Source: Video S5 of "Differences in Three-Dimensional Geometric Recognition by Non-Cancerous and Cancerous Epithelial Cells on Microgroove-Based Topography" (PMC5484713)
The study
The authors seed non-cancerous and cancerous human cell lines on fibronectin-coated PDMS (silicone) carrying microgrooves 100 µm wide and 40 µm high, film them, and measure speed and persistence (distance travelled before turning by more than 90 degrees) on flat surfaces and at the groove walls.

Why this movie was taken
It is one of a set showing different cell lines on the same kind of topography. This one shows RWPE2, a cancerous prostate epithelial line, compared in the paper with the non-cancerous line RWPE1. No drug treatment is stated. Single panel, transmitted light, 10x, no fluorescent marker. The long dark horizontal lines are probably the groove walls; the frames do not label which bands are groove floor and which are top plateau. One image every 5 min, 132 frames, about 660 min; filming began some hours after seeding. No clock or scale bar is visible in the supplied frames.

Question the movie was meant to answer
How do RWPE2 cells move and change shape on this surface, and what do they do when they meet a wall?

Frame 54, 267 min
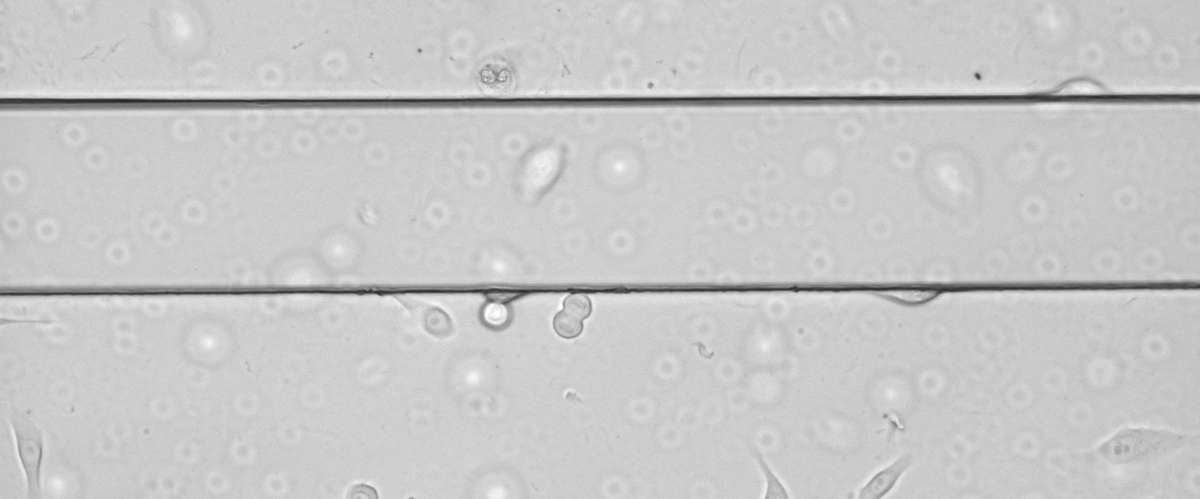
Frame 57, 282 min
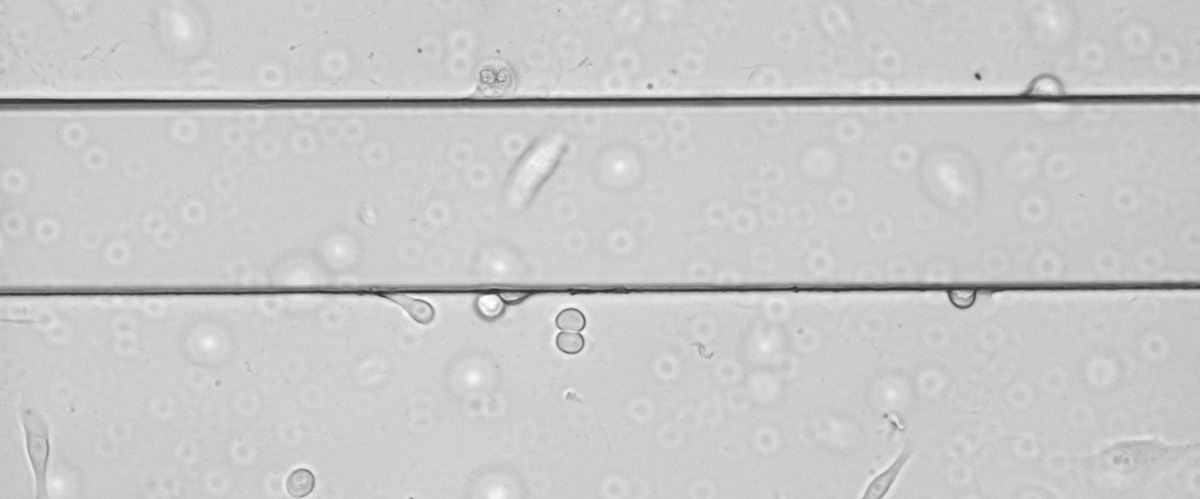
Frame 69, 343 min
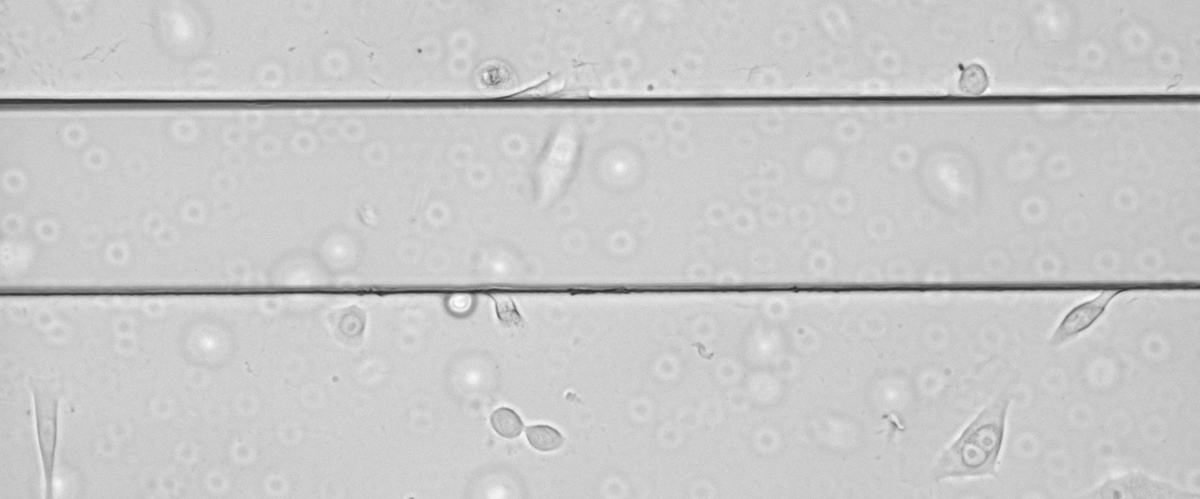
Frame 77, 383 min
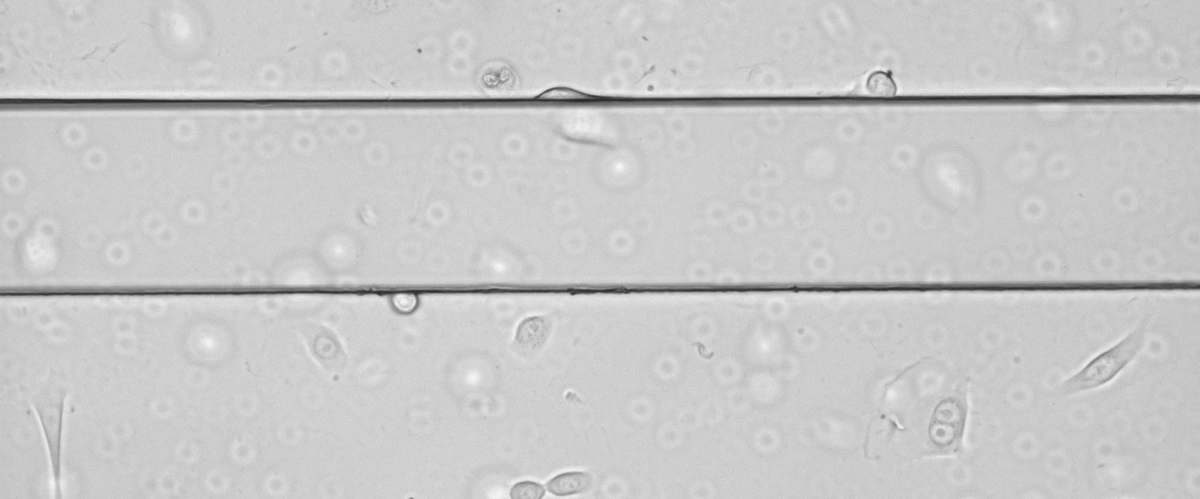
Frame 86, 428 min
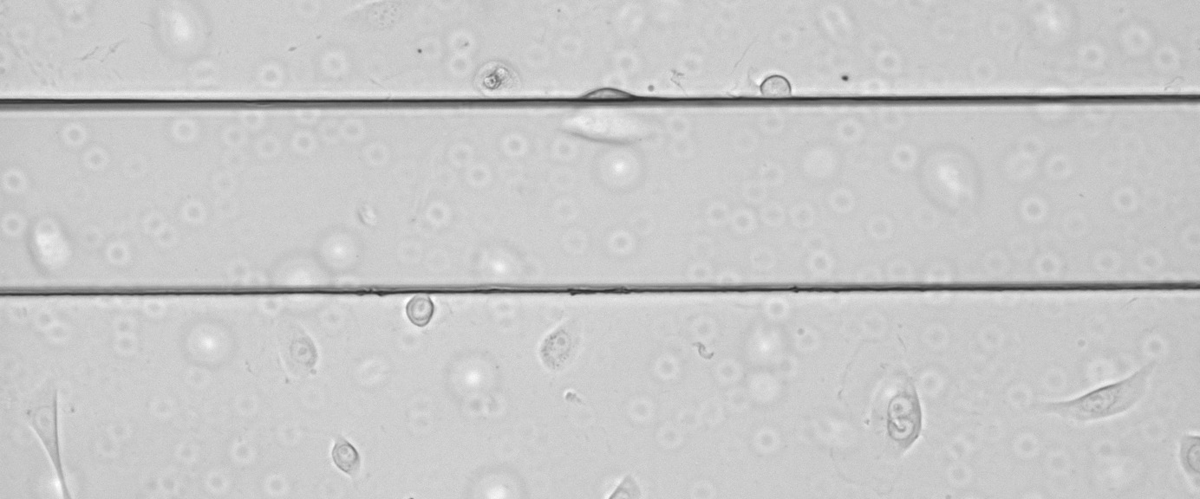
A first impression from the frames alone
Linked daughters rotate one way and travel side by side away from the wall. Seen: the daughter axis is almost perpendicular to the wall at 282 min and oblique at 297-317 min. It is nearly parallel to the wall at 358 min and slightly past parallel by 373-383 min. That is roughly 100 degrees of turning in one sense over about 100 min. In the same interval the pair moves about 80 µm almost straight away from the wall (middle band taken as 100 µm), and later in the run the movement is roughly across the link. The notes record turning and travel, but not the steady sense of rotation or the side-by-side geometry. Two independent crawlers tied together would often pull apart along the link. Inference: the link, probably a midbody, may couple the two polarities so that both cells face the same way. Unequal traction by the daughters, one still held to the wall at first, would also produce a turn.

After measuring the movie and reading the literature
Newly divided linked cells turn and travel together
In one of one filmed pair, two daughter cells still joined by a thin bridge turned about 100 degrees in one sense and crept side by side away from a wall for a while, but three single cells left the same wall in broadly the same direction, and whether the bridge coordinates the pair was not tested.

The movie contains one RWPE2 pair that can be followed, with no bridge cutting, polarity label or force measurement, so the cause of what follows is untested. A rounded cell divides beside the lower groove wall and its daughters stay joined by a thin bridge. The first reader said that the pair turns one way through about 100 degrees while moving side by side away from the wall, and suggested that the bridge couples their polarity.

The observation holds for this pair. Every image is stored twice. Over the unique images the link turns from 120 degrees at furrowing to 90 at frame 57, -9 at frame 75 and -14 at frame 79: 11 of 13 steps in one sense, one flat, one +2 within error. About 43 degrees fall in one step. The pair travels 80 um outward with straightness 0.93. Steps lie across the link (55-89 degrees) in 8 of 13, frames 59-75. Before that the pair moves nearly along its link, and by 77-79 it does so again while the bridge is still visible, although one daughter is then partly out of frame.

The timing is disputed. Figure 1b is this field flipped, and its printed times match frames 17-41 at 2.5 min per frame, so the turn took about 45 min. The caption says 5 min per frame, and the paper's mean RWPE2 speeds fit that slower clock better.

Does the bridge steer the pair? A simpler account is enough. Three of three unlinked cells tracked from the same wall also go outward. They were chosen after the fact, are faster than the pair and veer the other way by 15-31 degrees, so the match is approximate. The daughters first splay sideways; then the one nearer the wall advances more in six of eight steps, with one tie and one opposite, and overtakes the other. The bridge lies on the wall side in frames 71-75, like a trailing tether. A wall strand is unlikely for the main turn, since the pair looks clear of the wall, but an invisible one is not excluded.

Neither of two pairs in other lines repeats it: an RWPE1 pair turned and reversed with little travel, and an MCF-10A pair pulled far apart. Two further movies gave no usable division.

The paper's text and Figure 1 do not report it; Figures 2-5 and the supplementary figures were read as captions only. The nearest paper I opened reviews linked daughters that crawl and pull on their bridge; what is left as new is one pair's turn and short march across the link. I judge it an individual variant of known post-mitotic behaviour. Tracking many RWPE2 pairs against unlinked neighbours, then cutting the bridge, would decide it.

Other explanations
1) The link couples the two polarities (about 12%). For: parallel steps and side-by-side travel in 8 of 13 steps, bridge persists. Against: 3 of 3 singles also head outward; a tether of limited length makes steps parallel without polarity coupling; the geometry fails at 77-79 while the bridge is still visible; 0 of 2 pairs in other lines repeat it. 2) Wall anchoring of one daughter turns the pair (about 8%). For: the first 30 deg (53-57) occur close to the wall. Against: at 57 the pair is clear of the wall with no visible strand and the largest step follows; an invisible retraction fibre is not excluded. 3) Intrinsic chiral two-cell rotation (about 5%). For: one sense, 134 deg. Against: the rate falls from 43 deg to 0-14 deg per image, the pair translates, n = 1, and the RWPE1 pair reversed. 4) Local flow moving weakly attached round cells (about 5%). For: singles and pair all move outward. Against: stage drift at most 0.2 px, daughters extend protrusions, a neighbour stays at the wall until about frame 65. Not tested with free particles. 5) Other (about 5%). Chance meeting of unrelated cells is excluded: the furrow is seen at 53-55.

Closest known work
Nearest opened: PMC9730121 (passages only; review of abscission mechanics): daughters stay linked, respread, crawl apart and pull on the bridge, and later may move toward each other. Same: linked motile daughters with changing separation. Left as new: only that one pair turned in one sense and walked across its link for eight steps; neither appears in the passages read. Abstracts only: PMC5823655, tension-driven abscission in fibroblasts, same tether, no pair heading; PMC9943890, rotation of freely expanding epithelial colonies, many cells with junctions; PMC4686989, model in which polarity following velocity gives coherent rotation under confinement, no bridge; PMC11687927, model of polarity regulation across a cell-cell junction, closest to the reader's inference, no bridge. Searches covered titles and abstracts only, so absence of an exact match is weak.

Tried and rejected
First segmentation took in a neighbouring cell and gave wrong link angles at frames 53-57; redone with it excluded at five thresholds. Whole-pair ellipse orientation dropped because the mask filled the halo. RWPE1 segmentation fails at 113 and is unreliable at 83-85, 93 and 115-119; only 87-101 is used, where the reversal is also visible by eye. Single tracks are short (5, 8, 6 points), chosen after the fact, and the last points of singles 2 and 3 are near the frame edge or poorly placed. My first version said A led in seven of eight steps; a check gives six, one tie, one opposite. Viewing the MCF-7 movie failed as it was not opened.

